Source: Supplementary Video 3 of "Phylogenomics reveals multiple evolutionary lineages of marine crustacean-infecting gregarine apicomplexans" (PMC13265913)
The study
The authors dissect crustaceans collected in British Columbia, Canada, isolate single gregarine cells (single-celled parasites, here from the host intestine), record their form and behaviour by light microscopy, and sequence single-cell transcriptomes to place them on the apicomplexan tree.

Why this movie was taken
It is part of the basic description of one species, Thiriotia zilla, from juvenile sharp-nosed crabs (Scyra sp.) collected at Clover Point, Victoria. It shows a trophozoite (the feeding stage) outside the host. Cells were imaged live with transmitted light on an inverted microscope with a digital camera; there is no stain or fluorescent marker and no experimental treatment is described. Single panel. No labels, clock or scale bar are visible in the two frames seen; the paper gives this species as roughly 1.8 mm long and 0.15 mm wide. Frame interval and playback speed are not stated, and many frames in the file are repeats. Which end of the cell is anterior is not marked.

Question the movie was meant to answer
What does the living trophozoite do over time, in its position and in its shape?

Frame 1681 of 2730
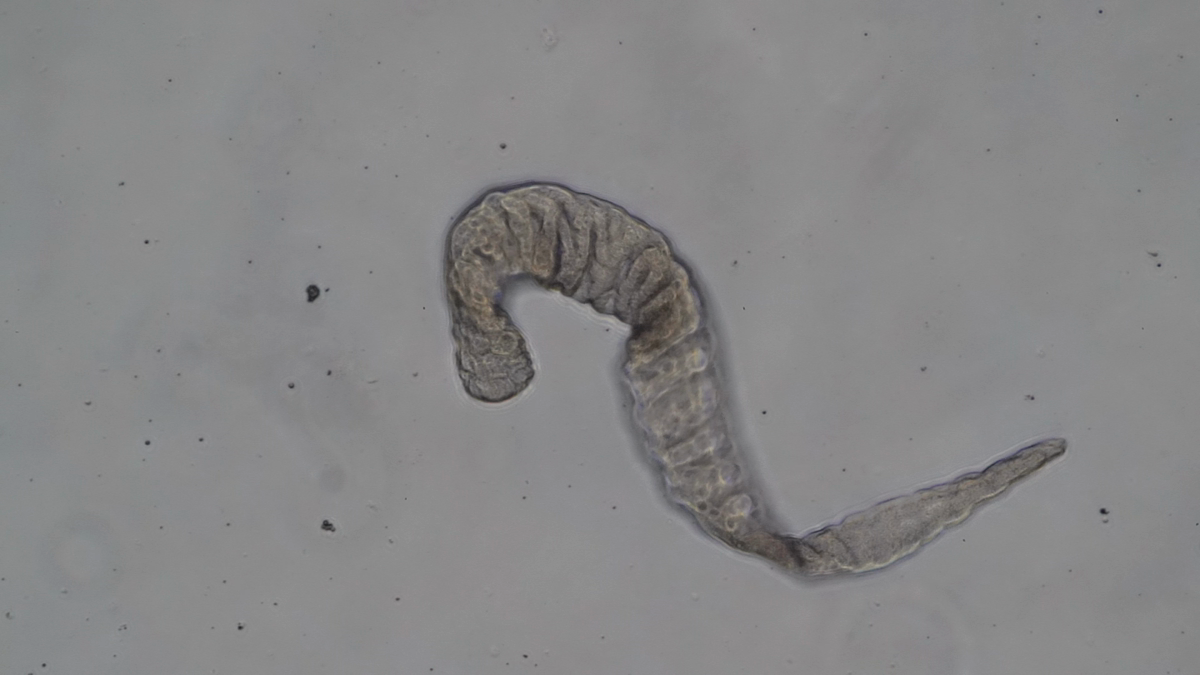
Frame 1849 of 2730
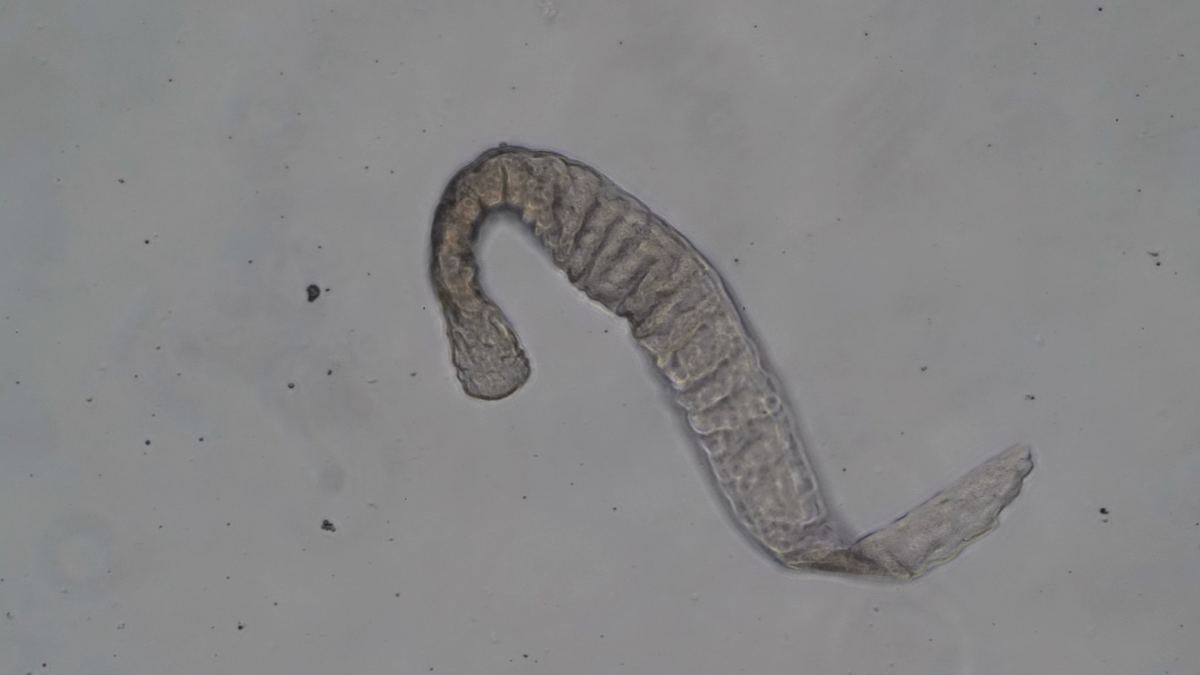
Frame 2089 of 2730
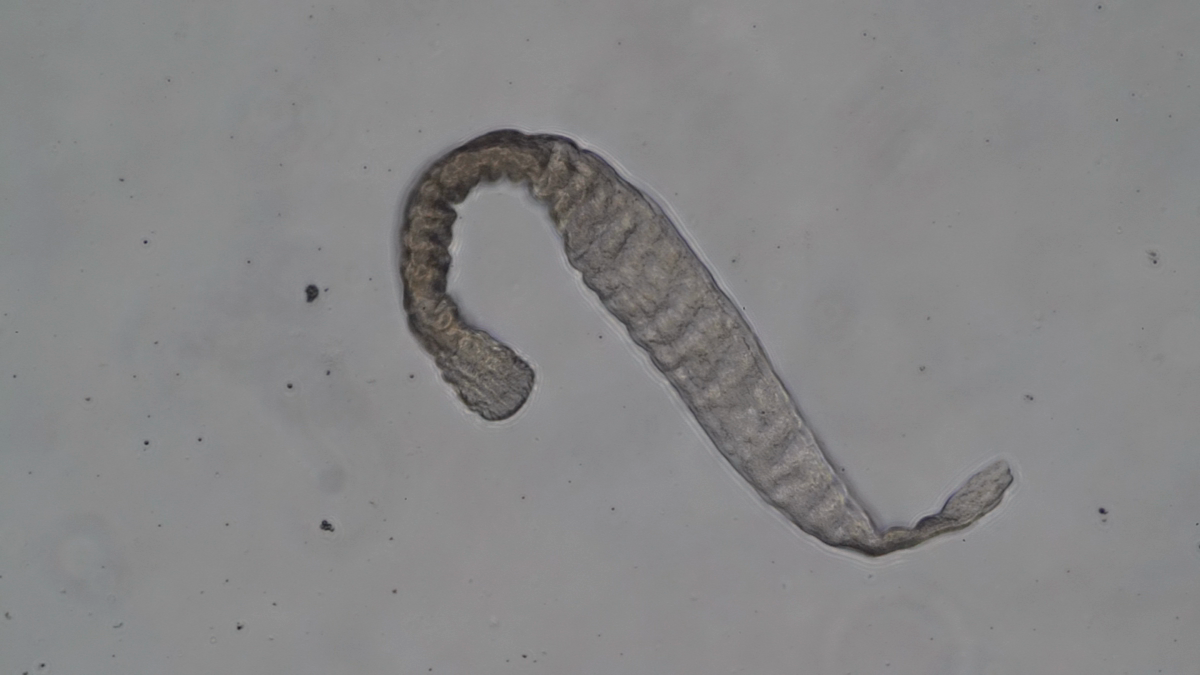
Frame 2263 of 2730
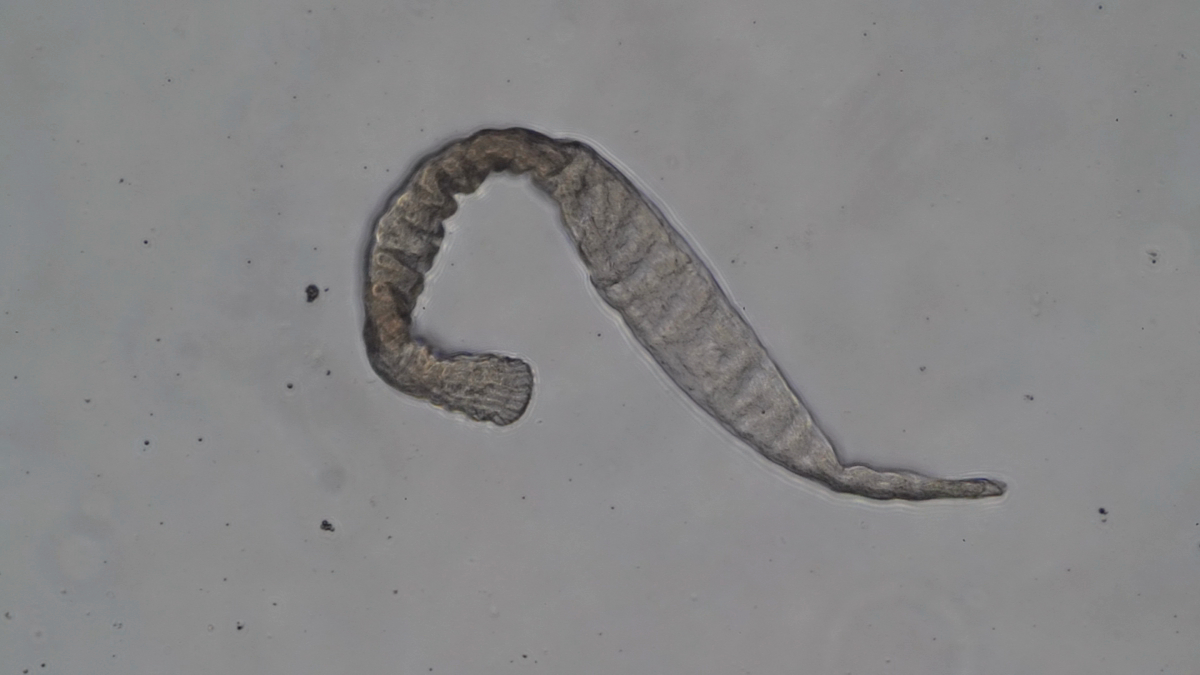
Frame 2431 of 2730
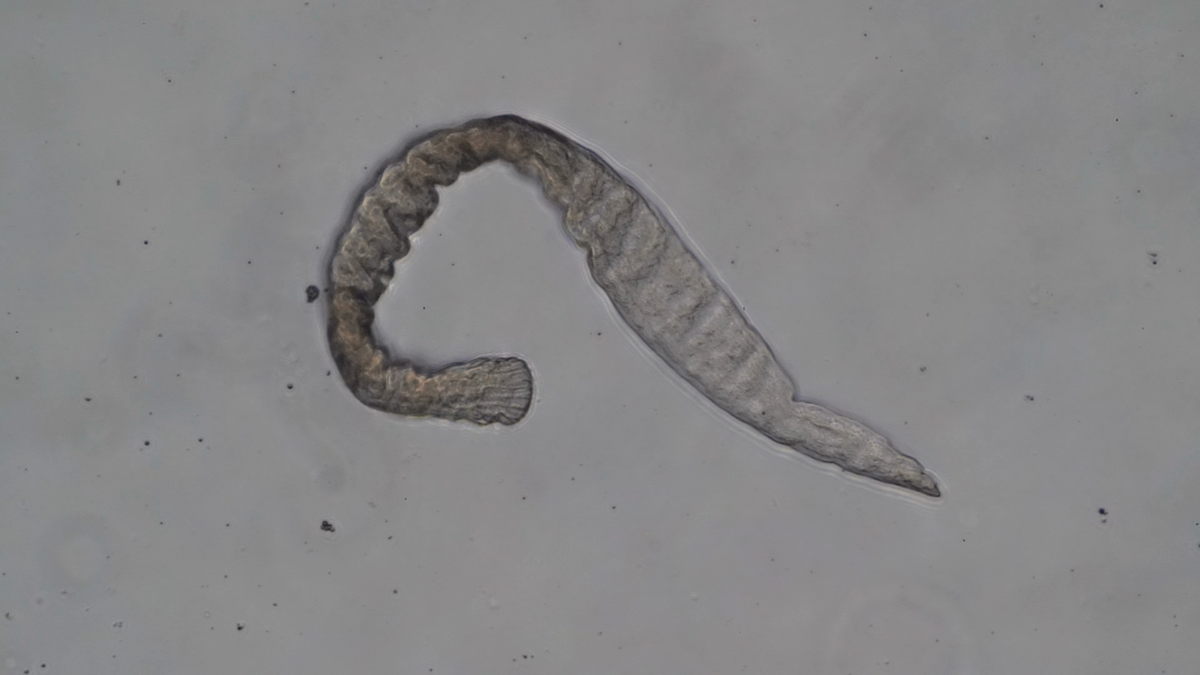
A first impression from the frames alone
The leading tip acts first like a hinge and then like a clamp, as if anchored. Seen: from about 1713 the tip of the knob stays almost in place while the trunk keeps advancing. Between about 1849 and 2258 the knob rotates by roughly a right angle about that place. After 2263 its direction also stays almost constant, although the arch behind it keeps bowing outward. Inference: an unattached front end pushed from behind should slide or keep swinging, so the tip is probably held by adhesion at the attachment area or by reversed or absent local thrust. In a relative the rounded front carries the attachment area (PMC3069048). The change from pivoting to fixed direction is not explained by the notes' simple statement that the front stalls.

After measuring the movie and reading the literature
Gliding parasite's front end stays nearly fixed
In one filmed giant gut parasite, the blunt front end hardly moves during the last third of the movie while the body keeps gliding into it and bows out into an arch; what holds the front back was not tested.

What caused the stall could not be tested: there is one cell, one movie, no contact imaging, and the second Thiriotia zilla movie is unavailable. The one mechanical test possible went partly against anchoring. A drag model predicts a front at least twice as fast as seen in 25 of 26 late steps, but it fails likewise at the rear in 21 of 35 early steps. It therefore does not single out the attachment end.

What is seen is clear. The field is steady: debris moves about two pixels, at most 3.5. The blunt knob has the ridged form of the end labelled epimerite in Fig. 2. In the last third of the movie, trunk texture slides forward along its axis, mostly at 25-48 px per 100 frames. The apex moves at about 3-5.5, apart from a slip at about 11 from 1880 to 2050. The slowest part of the body lies within 40 px of the front in 21 of 26 late steps. The excess length goes into a widening arch; from 2430 to 2700 the tip is displaced 5 px and the tail 117.

The first reader's timing and angles need correcting. The front slows by about 1450-1560, not 1713, and creeps nearly one knob width afterward. The knob turns in two bursts, and by 39-50° between 1849 and 2258, not a right angle. It turns a further 10-20° before stopping near 2400. The centre of turning lies inside the cap in 21 of 30 steps. When turning stops, the neck direction also freezes and the slow zone spreads from about 80 to about 200 px of arc. So the "clamp" is the whole front becoming quiet as bending moves backward.

A soft hold at the cap, with the cell buckling against it, is the leading inference at about 45%. Lost thrust or ordinary friction at a slow end is close behind, because the rear was also nearly still from 400 to 1200.

The only other movie opened, a Ganymedes pair, shows no stall, but is another species. The source paper already says the cell may be "perhaps attached at one part". Front-stopped gliding filaments are known to buckle, and simulated pinned filaments swivel and clamp. What is new is the location and measurement in one cell: a new case of a known kind. A gentle pull or flow with contact imaging would decide.

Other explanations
(1) Missing or reversed thrust, or higher ordinary friction, at whichever end is slow, without an anchor: about 35%. For: the rear also stalled early, and the same model misfits both ends. Against: with thrust removed from the front 120 px a moving tip of 5-16 px/100 fr is still predicted in the late windows, but with assumed friction. Untested: local thrust.

(2) Drag alone on a free tip: about 8%. For drag ratios 1.2-4 it predicts about 11-20 px/100 fr late at the front; observed 1.7-3.2 in four windows and 9.9 in the slip window. Weakened as a refutation because the model fails at the rear too.

(3) Active bending that happens to keep the tip still: about 8%. The trunk is gliding axially, but active curvature cannot be separated from buckling.

(4) Unseen transparent obstacle or mucus: about 4%. None visible; not excluded.

(5) Artefact of drift, stage following or repeated frames: excluded by fixed debris and continuing trunk motion.

For the stop in turning: longer contact of the neck, or loss of bending load as the arch enlarged. Not separable.

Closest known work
Nearest: PMC13265913 (source, opened) already suggests this cell may be attached at one part. Left as new: location at the front, timing, speeds, pivot position and slip, in 1 cell.

Nearest in mechanics: PMC12056559 (opened), simulated driven filaments pinned at one end swivel, then can be transiently clamped by stalled motors; molecular, simulated, and the clamp there leads to beating. PMC11178357 (opened): gliding cyanobacterial filaments buckle when the front hits a trap; visible obstacle, many events.

Others opened: PMC3849649, Gregarina bends the protomerite to right or acute angles, notably at barriers; PMC11631758, pendulum and patch gliding of Toxoplasma and Plasmodium on a contact patch; PMC3069048, T. pugettiae has a broadened fold-free anterior mucron, glides and curls, no pivot in passages read; PMC5480980, Siedleckia attached by its mucron makes pendular movements but does not glide; PMC9250747, Porospora glides up to 60 µm/s, no held front in passages read.

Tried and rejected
First report corrected: it gave 10-25 times for trunk against tip, using a point 20 px behind the apex that is close to the pivot; the apex itself is faster. It also counted the drag model as support for adhesion; run at the rear end and over drag ratios 1.2, 2 and 4, the model misfits there too, so that support is withdrawn.

Other: a segmentation run with no output was replaced; script errors; first debris positions did not track and were replaced; debris tracking in Video 5 failed after about frame 800, so its tip displacement is by eye; midline angles before about 1250 are noisy and not used; model thrust was unphysical at 1450-1680; Video 4 refused.

